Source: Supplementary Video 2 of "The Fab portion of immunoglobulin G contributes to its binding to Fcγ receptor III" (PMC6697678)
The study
The authors use high-speed atomic force microscopy (HS-AFM) to watch single human, humanized and mouse/human-chimeric IgG1 antibodies, or their Fc fragments, meet the soluble extracellular part of human FcγRIIIa (sFcγRIIIa). They also use hydrogen/deuterium exchange mass spectrometry to look for contact sites.

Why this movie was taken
It is one of three movies of full-length antibodies; a title card names trastuzumab, a humanized anti-HER2 IgG1. No cells are filmed, only purified proteins. sFcγRIIIa, which has two extracellular domains, is held on nickel-coated mica by a C-terminal histidine tag, and antibody is added to the buffer (50 mM Tris-HCl, pH 8.0, 150 mM NaCl, room temperature). There is no fluorescent label: the brown-gold colour is AFM topography, brighter meaning higher. Single panel, tapping mode, 0.2 s per scan, with a clock in seconds at top left. Scale and colour-height range are not given.

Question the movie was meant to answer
Does full-length trastuzumab interact with the immobilized receptor, and if so, how long does each encounter last?

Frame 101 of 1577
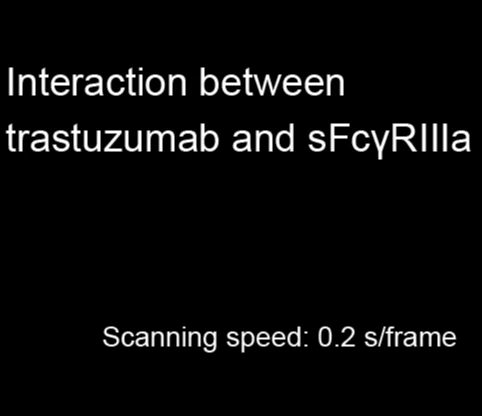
Trastuzumab and the FcγRIIIa ectodomain form a two-protein version of the contact that lets natural killer cells recognise antibody-coated targets. Trastuzumab is a Y-shaped IgG1 of about 150 kDa: its two Fab arms bind HER2, and a flexible hinge joins them to the glycosylated Fc stem. In crystal structures of Fc with this receptor, the membrane-proximal receptor domain wedges between the two Fc chains just below the hinge, giving one receptor per antibody. The affinity is modest, so on a cell stable signalling depends on many antibodies clustering receptors, which leads to killing of the target.

Here the C-terminal histidine tag should hold the much smaller receptor by the end that normally faces the membrane, leaving its two domains exposed to antibody in solution. With no HER2 present, the assay asks how long single antibodies stay on the receptor, and whether parts beyond the Fc, such as the Fabs, also touch it. Visits much shorter than the 0.2 s scan could be missed, and nonspecific sticking to mica must be ruled out.

The system's state cannot be read yet: this frame is only the title card naming the two partners and the scan time, so it shows neither receptor nor binding.

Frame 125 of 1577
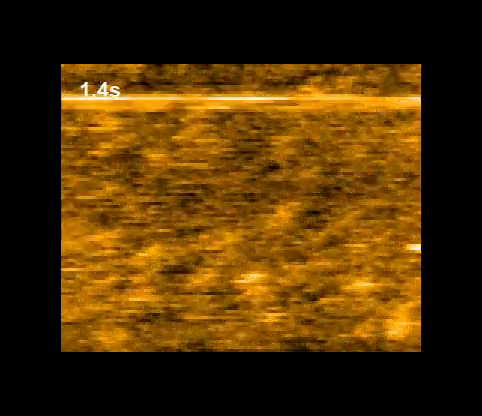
The receptor layer appears to be at rest, with no antibody visit that can be identified in the first 1.4 s. The field is about 200 by 160 nm, and the surface is a low, crowded carpet of small bumps, as expected for two-domain ectodomains packed side by side on nickel mica, though single receptors cannot be told apart from substrate roughness here. A few higher spots in the lower part of the field, the tallest near the lower right corner, stay in place from scan to scan. They are therefore anchored, perhaps receptors standing taller, small receptor clusters or stuck protein.

No clearly taller, antibody-sized body lands and then leaves. The brief streaks, only a scan line or so thick, could be loosely held receptor, or trastuzumab if any is present, moving faster than the tip can trace, but tip noise would look the same. The tall band at 1.4 s spans the whole width, so it is a scan disturbance and not binding. Whether antibody is already in the buffer cannot be told, so this stretch serves as a baseline map of what stands on the surface.

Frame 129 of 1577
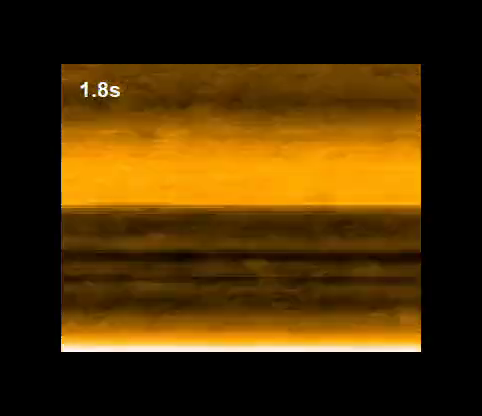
The receptor layer is still in place under the tip at 1.6 and 1.8 s, and nothing here counts as binding. The apparent height rises and falls by whole scan lines, in bands spanning the full width, whereas an antibody on a receptor would make a compact local bump. With the line-by-line swings taken away, the fine relief at 1.6 s matches the first 1.4 s almost unshifted, and at 1.8 s it matches after the scan area has slid by roughly 10 nm. The anchored bodies have therefore not been stripped or replaced; the cantilever's baseline is moving while the tip still feels the proteins.

Trastuzumab being added to the buffer is a plausible trigger, because added liquid bends the cantilever and shifts its baseline. The companion movies of other antibodies and Fc fragments also lose their baseline within about the first 2 s, which favours a deliberate step over a chance knock, although the addition itself is not shown. If so, the first 1.4 s showed receptor alone, and any body already standing then is not a trastuzumab arrival. True heights cannot be compared until the baseline settles.

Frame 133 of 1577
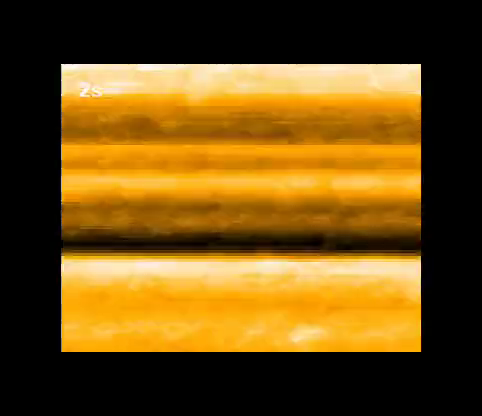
The receptor layer remains attached at 2.0 s, and no trastuzumab visit can be read. The disturbance has grown: apparent height now jumps from very low to saturated within a few scan lines across the whole width. With several scans now affected, a passing protein is an even less likely cause, while a lasting disturbance such as liquid being added fits better, though this remains a guess. The tall band at 1.4 s may have been its start.

Fine bumps show through the bands and still match the baseline pattern, shifted by nearly 20 nm, so the tip touches the layer and the receptors have not been stripped away. One compact higher patch near the lower edge lies in surface that was just outside the baseline field, so it has come into view as the scan area slid and need not have landed. It could be an anchored receptor cluster, stuck protein or antibody, because that spot was not seen before. If antibody was just added, it must still mix and diffuse to the surface, so binding may lag the disturbance.

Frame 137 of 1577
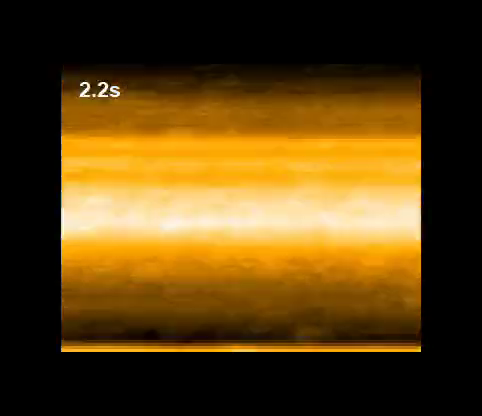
The receptor layer is still attached at 2.2 s, and no trastuzumab encounter can be read. The apparent height rises and falls in one broad swell over most of the scan, then jumps near the lower edge. Within a single 0.2 s scan the baseline therefore moves by more than the relief of the layer, across the full width. That fits continuing movement of the cantilever or liquid and not proteins rearranging. Whether antibody addition caused it remains a guess.

Fine bumps ride on the swell in the same arrangement as before the disturbance, displaced together, so the tip is still following the protein layer. The compact patch noted near the lower edge at 2.0 s may persist as a faint rise at about the same place. If real, this favours an anchored cluster or stuck protein over a visit lasting less than one scan, but an antibody bound for two scans would look the same. Binding time cannot be measured until the baseline settles.

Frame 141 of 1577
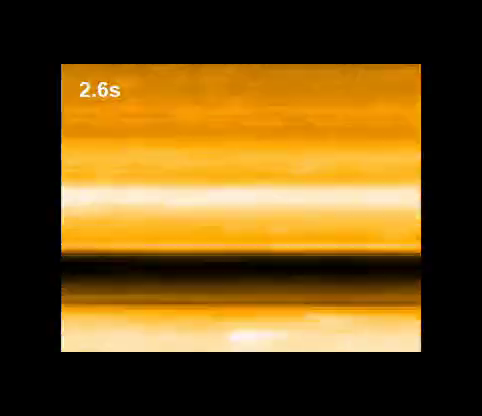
The receptor layer stays anchored through the disturbance, and no trastuzumab arrival or departure can be identified by 2.6 s. A pair of raised patches near the lower edge shows at 2.4 and 2.6 s, probably faintly at 2.2 s, and keeps roughly the same spacing while both appear slightly higher in the field at 2.6 s. A shared shift fits the scan area sliding under the tip, whereas two antibodies wandering independently would be unlikely to move together. The scan area now lies some 25 nm further down the surface than at the start, and both patches sit in that newly exposed strip, so their appearance does not show that anything landed.

Tall receptors, small receptor clusters or stuck protein remain the likeliest identities, though antibodies bound for about 0.4 s or longer are not excluded, because this strip was not seen earlier. The patches' apparent height cannot decide, since the baseline still drops and recovers across the full width by more than the layer's relief. Visits elsewhere could be hidden in those bands.

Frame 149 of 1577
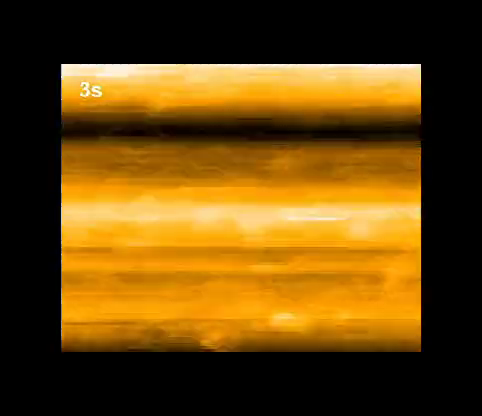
The receptor layer still appears anchored, and no trastuzumab landing or release can be picked out by 3.0 s. The pair of raised patches near the lower edge moves sideways together, toward the left, over the 2.6, 2.8 and 3.0 s scans with nearly constant spacing. That supports drift of the scan area under the tip and not two proteins diffusing independently. Having now been seen in scans spanning about 0.6 s, the pair could be antibodies only if both visits lasted at least that long, so stuck protein or receptor clusters remain likelier.

Contact with the proteins is probably improving: by 3.0 s the swings are weaker over the lower part of the field, although a deep drop persists higher up. Several rounded bumps now stand out mid-field. They could be receptors coming back into view or newly bound antibody, and one scan cannot separate these. The thin bright streak among them may be a fleeting molecule or tip noise. Any dwell-time measurement must follow molecules relative to the drifting patches.

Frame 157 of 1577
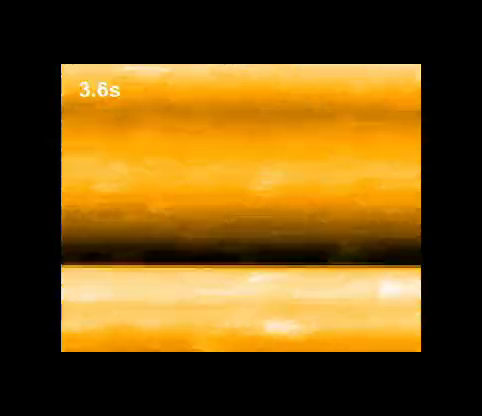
The receptor layer is still intact and attached, with no trastuzumab landing or release identifiable by 3.6 s. At 3.4 s the tip briefly follows the proteins well, and the crowded small bumps return across most of the field, as expected if the histidine-tagged receptors stayed on the mica. By 3.6 s the baseline sinks and then jumps abruptly, so the recovery I suggested at 3.0 s was temporary.

The pair of patches near the lower edge shifts right and slightly up at 3.2 s, then back at 3.4 s, with similar spacing. The scan area is wandering by tens of nanometres over the surface while both patches stay anchored. One is still clear at 3.6 s; its partner is too faint to call, which is not evidence of release. The bright patch near the right edge at 3.6 s is not an arriving antibody: relative to the rest of the layer it lies where the tallest body stood in the lower right corner during the first 1.4 s. That body has therefore outlasted the disturbance so far.

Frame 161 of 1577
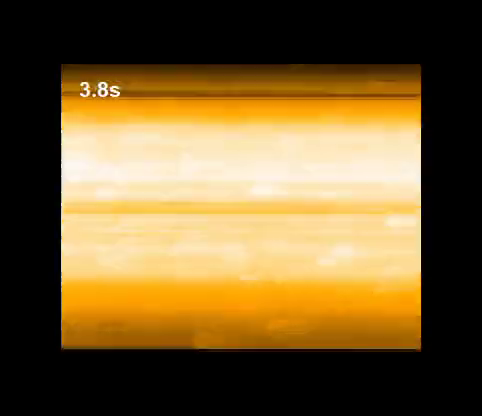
The receptor layer remains anchored at 3.8 s, and no trastuzumab landing or release can be established. Two bumps in mid-field, one left and one central, were faint at 3.6 s and now reappear slightly lower in the field with about the same spacing. Two independently diffusing antibodies would be unlikely to keep that spacing, so these are probably fixed receptors, receptor clusters or stuck protein, seen through movement of the scan area. The clear lower patch of 3.6 s persists only as a faint rise, and the bright one near the right edge is at most a weak trace. Both now lie where the baseline is falling, so their fading is not evidence of release.

Two other compact bumps stand out on the right. The lower one lies where a tall body already stood in the first 1.4 s, beside the body of the lower right corner, so it is an old object returning to view. The other falls near the edge of the baseline field and is probably old too, but less surely. Both areas lay largely in the deep baseline drop at 3.6 s.

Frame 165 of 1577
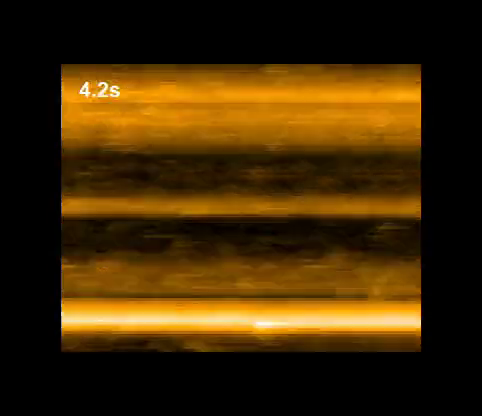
The receptor layer stays anchored through 4.2 s, with no trastuzumab landing or release that can be established. At 4.0 s the tip follows the proteins better, and the pattern of bumps agrees well with that of the first 1.4 s once the slide of the scan area is allowed for. Both bumps on the right at 3.8 s reappear at nearly the same places alongside the central bump. At least the lower one is an object that stood there before the disturbance. Several other compact bumps sharpen mid-field where 3.8 s showed only faint, saturated relief, so their appearance is recovered contact and not arrivals.

At 4.2 s the baseline drops in full-width bands again, and the fading of most bumps is not unbinding; faint lumps remain at some of the same places. Near the lower edge the familiar patch stays, with a likely partner at similar spacing, which weakens any idea that the partner was released at 3.6 s. The patch's extra height at 4.2 s comes largely from the tall band beneath it, so it does not show an antibody joining.

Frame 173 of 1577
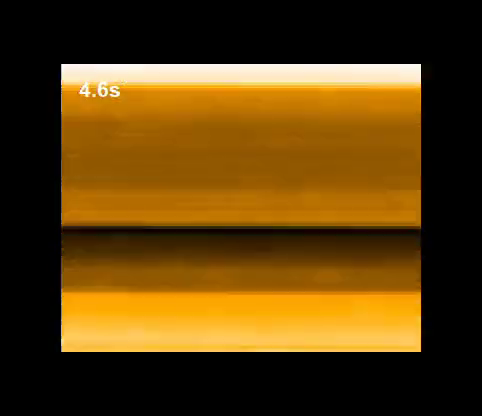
The receptor layer is hard to see by 4.6 s but is still there, and neither trastuzumab binding nor release can be read. At 4.4 s the pair near the lower edge is still recognisable, and both members sit lower in the field with similar spacing. Shared movement again fits the scan area sliding back over anchored proteins. If they are the patches first clear at 2.4 s, they have lasted about 2 s, with gaps. Stuck protein or receptor clusters remain likelier, but antibodies bound that long are not excluded.

At 4.6 s the full-width bands swamp the fine bumps. Their weak relief nevertheless keeps the arrangement seen before the disturbance, so the tip is still sensing the proteins over at least part of this scan and has not lifted clear of them. Receptors stripped from the mica would be expected to lose that shared pattern, so the faintness is not evidence of detachment. Occupancy still cannot be judged, because true heights are hidden under the moving baseline.

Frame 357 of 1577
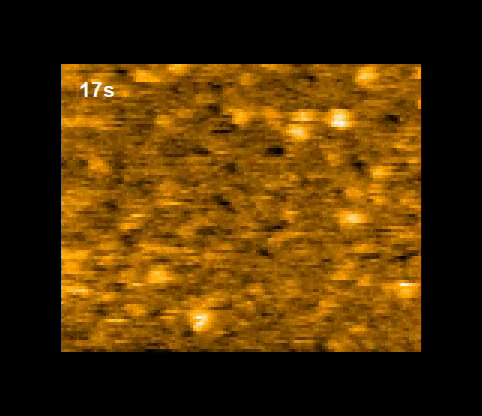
The receptor layer survived the disturbance unchanged. At 5.0 s the crowded bumps are back on a level baseline in the same arrangement as before, shifted sideways by about 35 nm, so receptors were not stripped and occupancy can now be followed scan by scan. Whether antibody was added remains a guess.

The tallest bodies are anchored objects that were there first. The lower body and its left partner, with a small bump beside them, already stood in the first 1.4 s, so if the disturbance was the addition they are probably receptor clusters, tall receptors or stuck protein and not trastuzumab. Between 11 and 13.2 s the scan area pans steadily by about 80 nm. The tall bodies on the right enter from the edge during this pan, so they did not land, and their state before the addition is unknown.

The best early candidate visit is a compact bump in the lower left that rises from the carpet at 7.4 s and is gone by 10.4 s, about 3 s. A bump beside the upper right pair at 17 s shows in only about three scans and is weak, so it could be a fleeting touch or noise.

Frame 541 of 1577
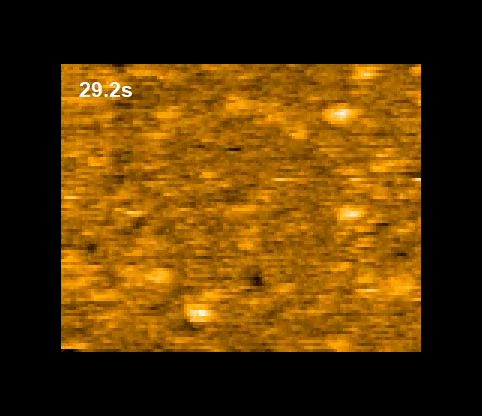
Most of the tallest bodies stay in place for these 12 s, which persistence alone cannot assign to trastuzumab. The lower pair has now stood since before the disturbance, nearly 30 s, so it more likely marks receptor clusters or stuck protein than bound antibody. The bodies on the right hold their arrangement from 17 to 29.2 s, and could be either, since nobody saw those sites empty.

Short changes are better candidates for encounters. A compact bump stands out on the right, below a persistent body, from 18.4 to 19.0 s, with bare carpet before and after, which fits a visit of about 0.8 s. It could be antibody on a receptor, or a receptor flexing upward. The bump adjoining the upper body's neighbour at 17 s fades within about half a second.

The neighbour itself loses roughly 40% of its displayed relief in one step between 23.4 and 23.6 s and does not regain it by 29.2 s, while the taller body beside it stays high. The change is therefore local. Release of one molecule from a pair, or a complex collapsing to a flatter pose, would both leave such a lower remnant.

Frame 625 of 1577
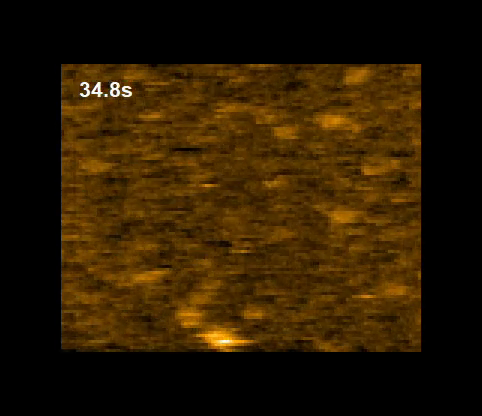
A taller body joins the lower persistent body between the scans at 34.4 and 34.6 s, the strongest candidate so far for a trastuzumab encounter. It is compact and elongated, the tallest object in the field, and its site was level with the carpet in every scan since the layer recovered. Its centre lies some 20–25 nm from the old body, too far for one receptor but close enough for a neighbouring site. The old body remains, so a hop from it is unlikely; a new antibody landing on an adjacent receptor fits best, though stuck protein arriving from solution would look the same.

The old body looks lower at 33 and 33.8 s, but those scans are dim as a whole, the persistent bodies on the right dip too, and it is back at full height from 33.2 to 33.6 s. It has not released anything. Likewise the upper right body is low only at 30.8 and 31 s and recovers by 31.2 s, so flexing or uneven tracking fits better than release. A high spot at the right edge lasts three scans, 33.8 to 34.2 s, possibly a short visit or a neighbouring body flexing.

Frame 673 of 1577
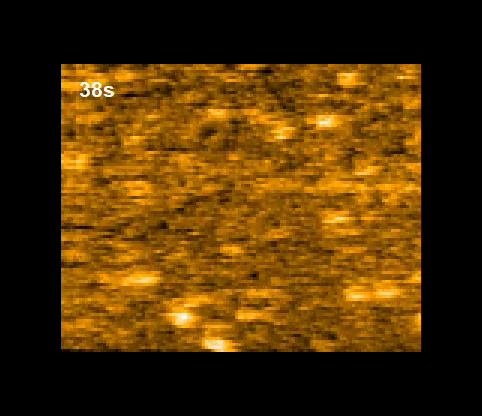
The newcomer that joined the lower persistent body stays bound, which strengthens the case for a trastuzumab encounter lasting at least 3.4 s. It appears in every scan from 34.6 to 38 s, keeping its place beside the old body as both shift slightly left with the rest of the layer. The lower edge of the field partly cuts it off, so its full shape and height are uncertain. The old body stands at full height again from 35.2 s with the newcomer still present, making a hop from the old site less likely than a second molecule landing alongside.

At 35.4 s, for one scan only, the newcomer looks larger and reaches upward, perhaps from swinging Fab arms, a fleeting extra molecule or tip drag. The upper right body is low in a single scan at 36.4 s and tall on either side of it, so flexing or uneven tracking fits better than release. The twin peaks at lower right at 38 s had weaker precursors, so they are not a clear arrival.

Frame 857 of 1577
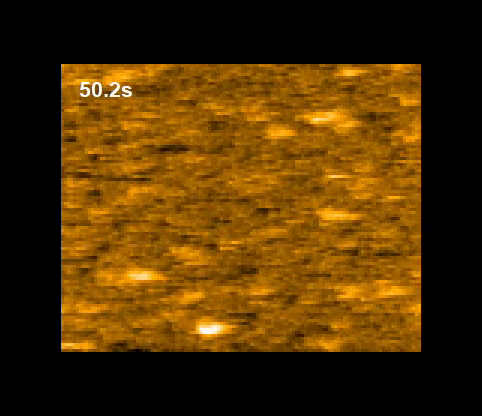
The lower persistent body detaches between 39.2 and 39.4 s, the first clear loss of a long-standing object. It is at full height in one scan and reduced to a low remnant in the next, sinking further into the carpet by 50.2 s, while its neighbours stay high. The loss is therefore local and not a tracking fault. Because this body already stood in the first scans, before the disturbance, it is probably not trastuzumab that landed during the movie. A receptor cluster or loosely stuck protein leaving the mica fits better, unless antibody was present from the start.

The newcomer remains the tallest object, so its stay has reached at least about 15.6 s. It shifts by roughly 4 nm relative to other bodies around 40 s, just after the loss beside it, perhaps re-seating, although the field edge had been cutting it off. The left body becomes steadily taller from 38 s, which could be antibody joining it or a change of pose.

On the right, a body that had stood at modest height since 13 s rises a little near 46–47 s and is low by 49.2 s, so flexing fits at least as well as a visit. The left, upper right and mid-right bodies persist.

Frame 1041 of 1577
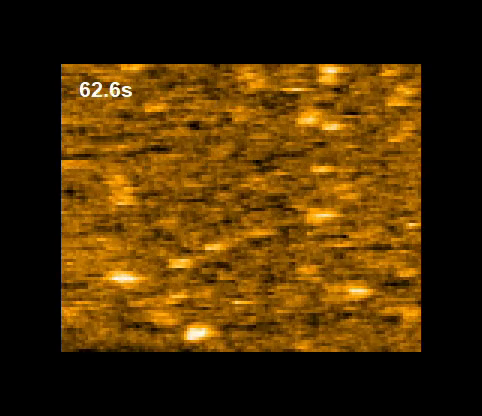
Trastuzumab probably lands at the top edge between 53.4 and 53.6 s: a compact body, among the tallest in the field, appears in one scan on a site that had been level with the carpet since it came steadily into view. It stays for the next 9 s, apart from dips around 55.2 s and again at 62.4–62.6 s, where a low lump remains. Dips that brief fit flexing or uneven tracking better than release and rebinding. The newcomer also remains tall to 62.6 s, 28 s so far if it is one molecule.

The bump left of the upper right body disappears between 55.6 and 55.8 s while its neighbour stays high, a probable release. At the same moment a compact body appears about 55 nm further left and stays until 58.2 s, a visit of about 2.5 s. Transfer of the released molecule is possible, but two independent events would look the same.

At 58.2 s a lower bump rises within about 5 nm of where the lower body was lost and then fluctuates without disappearing, perhaps rebinding to the same receptor patch. The lower-right and top-right bodies grow on weaker precursors, so flexing fits as well as new binding.

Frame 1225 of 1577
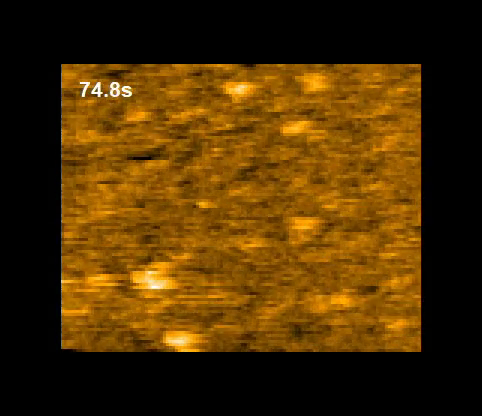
Trastuzumab probably lands on, or hops to, a receptor site just right of the left persistent body between 72.4 and 72.6 s. A low bump had been growing there since about 63 s; within one scan it becomes broad and one of the tallest objects, and it stays so to 74.8 s. The left body, about 24 nm away, starts to fall in the same scan and is only a low trace by 74.2 s. That coincidence favours a hop or a rearranging two-site complex over unrelated events, but release at one site with a separate landing at the other is not excluded. The irregular, two-peaked shape could reflect antibody arms or two molecules.

The top-edge body returns to full height at 63.0 s, so its dip lasted only three scans, and it stays to 74.8 s. Its stay has reached about 21 s if it is one molecule. The lower-right body weakens gradually between about 72.6 and 74.4 s without the abrupt drop seen in other losses, so flattening or partial release fits. The newcomer persists, extending its apparent stay to about 40 s if it is one molecule.

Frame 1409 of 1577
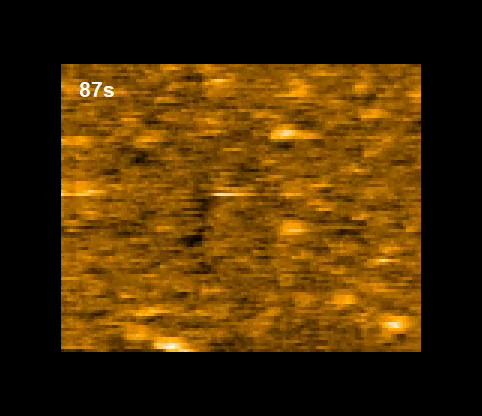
Trastuzumab probably releases from the site just right of the left persistent body between 79.2 and 79.4 s. The tall state is seen in every scan from 72.6 s, so it lasted about 6.8 s, one of the encounters with both landing and release in view. The smaller bump left behind looks like the one that stood there before the landing, so it more likely marks the receptor site or another resident protein than a second antibody leaving later. It fades at about 86 s.

A second encounter follows close by: from 80.4 to 82.2 s a compact body stands at the place the left persistent body had occupied, for about 2 s, then drops to carpet level. It begins 1.2 s after the release, so rebinding or a hop is possible, but so is a new molecule. On the far right another body stands clearly from about 78 to 79.8 s, a further visit of roughly 2 s; the one at 87 s lower down is strong in a single scan only.

The newcomer stays at the lower edge, about 52 s so far if one molecule. The top-edge body is at full height to 86.8 s and dips at 87 s. The upper and mid-right bodies persist.

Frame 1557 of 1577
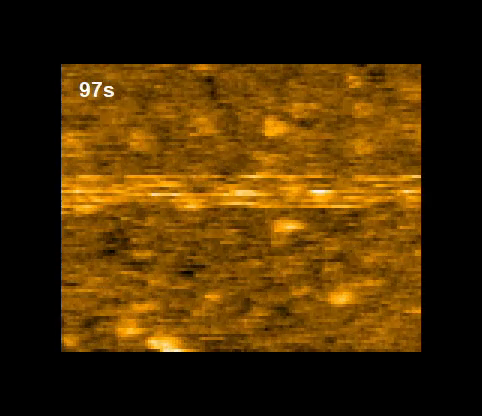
Trastuzumab probably releases from the top-edge site between 94.8 and 95.0 s. The body is tall in one scan and level with the carpet in the next, stays absent to 97 s with the site still in view, and its neighbours remain high. Its dips at 87.0–87.2, 88.4 and 88.8 s are one or two scans long, so flexing or uneven tracking explains them better than repeated rebinding. Counted from its landing at 53.6 s, this is one stay of about 41 s with both ends seen.

The mid-right body becomes much larger and taller for five scans, 93.0 to 93.8 s, then returns to its usual size. A second antibody touching for about 1 s, or the bound one rearing up, would both do this. The site near the upper left that was visited at 55.8–58.2 s carries a compact bump again, clearest from about 90.4 to 94.4 s. The lower-right body grows taller from 95 s.

The newcomer at the lower edge persists to 97 s, about 62 s if one molecule, as do the upper and mid-right bodies. The full-width band at 97 s is a scan disturbance. Brief encounters occur alongside long stays, although identity remains inferred from height and persistence.

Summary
Trastuzumab binds FcγRIIIa through its Fc stem, the contact natural killer cells use to recognise antibody-coated targets. Here the receptor's two extracellular domains should be tethered by the end that normally faces the membrane, so a docked antibody should appear as a taller, compact body. From about 1.4 to 4.8 s full-width height swings disturb the record; antibody addition is the likely cause, because the companion movies show the same early disturbance. The receptor carpet is in the same arrangement at 5.0 s, so it was not stripped off.

Two tall bodies, the lower one and its left partner, stood before the disturbance and are probably not newly bound trastuzumab. Against them, new bodies appear on sites that were empty. A newcomer lands between 34.4 and 34.6 s and is still there at 97 s. Another lands at the top edge at 53.6 s and leaves after 94.8 s. Shorter visits last from under 1 s to about 7 s, the clearest at 72.6–79.2 s beside the left body. The lower old body detaches between 39.2 and 39.4 s. The system mixes long and short stays, with no net change in occupancy established.

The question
The movie answers partly. Interaction is likely: several bodies appear within one 0.2 s scan on empty, steadily tracked sites, and some leave as abruptly. Stays with both ends seen are about 41 s (top edge, with dips of up to about 0.6 s), 6.8 s, 3 s (7.4–10.2 s), 2.5 s (55.8–58.2 s), about 2 s (far right at 78–79.8 s, left site at 80.4–82.2 s) and 0.8 s (18.4–19.0 s). The newcomer's 62 s is a minimum, because the movie ends first.

These few events are not a dwell-time distribution. Rebinding within one scan could join visits, and visits shorter than 0.2 s are missed. Sticking to mica and flexing receptors are not excluded without a receptor-free control; the first 1.4 s is at best a short antibody-free baseline. Tall bodies on the right entered view by a pan of the scan area at 11–13.2 s, so their start is unknown. The 1.4–4.8 s stretch shows where bodies stand but not their heights.

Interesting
1. Stays differ from under 1 s to more than 60 s. Some antibodies may gain extra contacts, perhaps through the Fabs, or Fc and receptor glycans may vary; stuck protein could also explain the longest. Moderate confidence in the spread, low in its cause. Compare dwell times for Fc fragments, uniform glycoforms and a non-binding Fc mutant.

2. Changes recur at or beside occupied sites. The body at 72.6 s rose about 24 nm away as the left one fell, the left site was filled again for 2 s at 80.4 s, and a bump rose at 58.2 s within about 5 nm of the body lost at 39.4 s. Hopping, rebinding or dense receptor patches could do this. Low confidence. Track labelled antibody at several receptor densities and compare with random landing.

3. Bodies change height without leaving: the top-edge one dips for a few scans at a time, and the mid-right one is much taller for about 1 s at 93 s. The antibody may flex its arms, or a second molecule may touch it. Low confidence, as uneven tip tracking contributes. Repeat at lower force and higher resolution, with Fc alone and with HER2-capped Fabs.

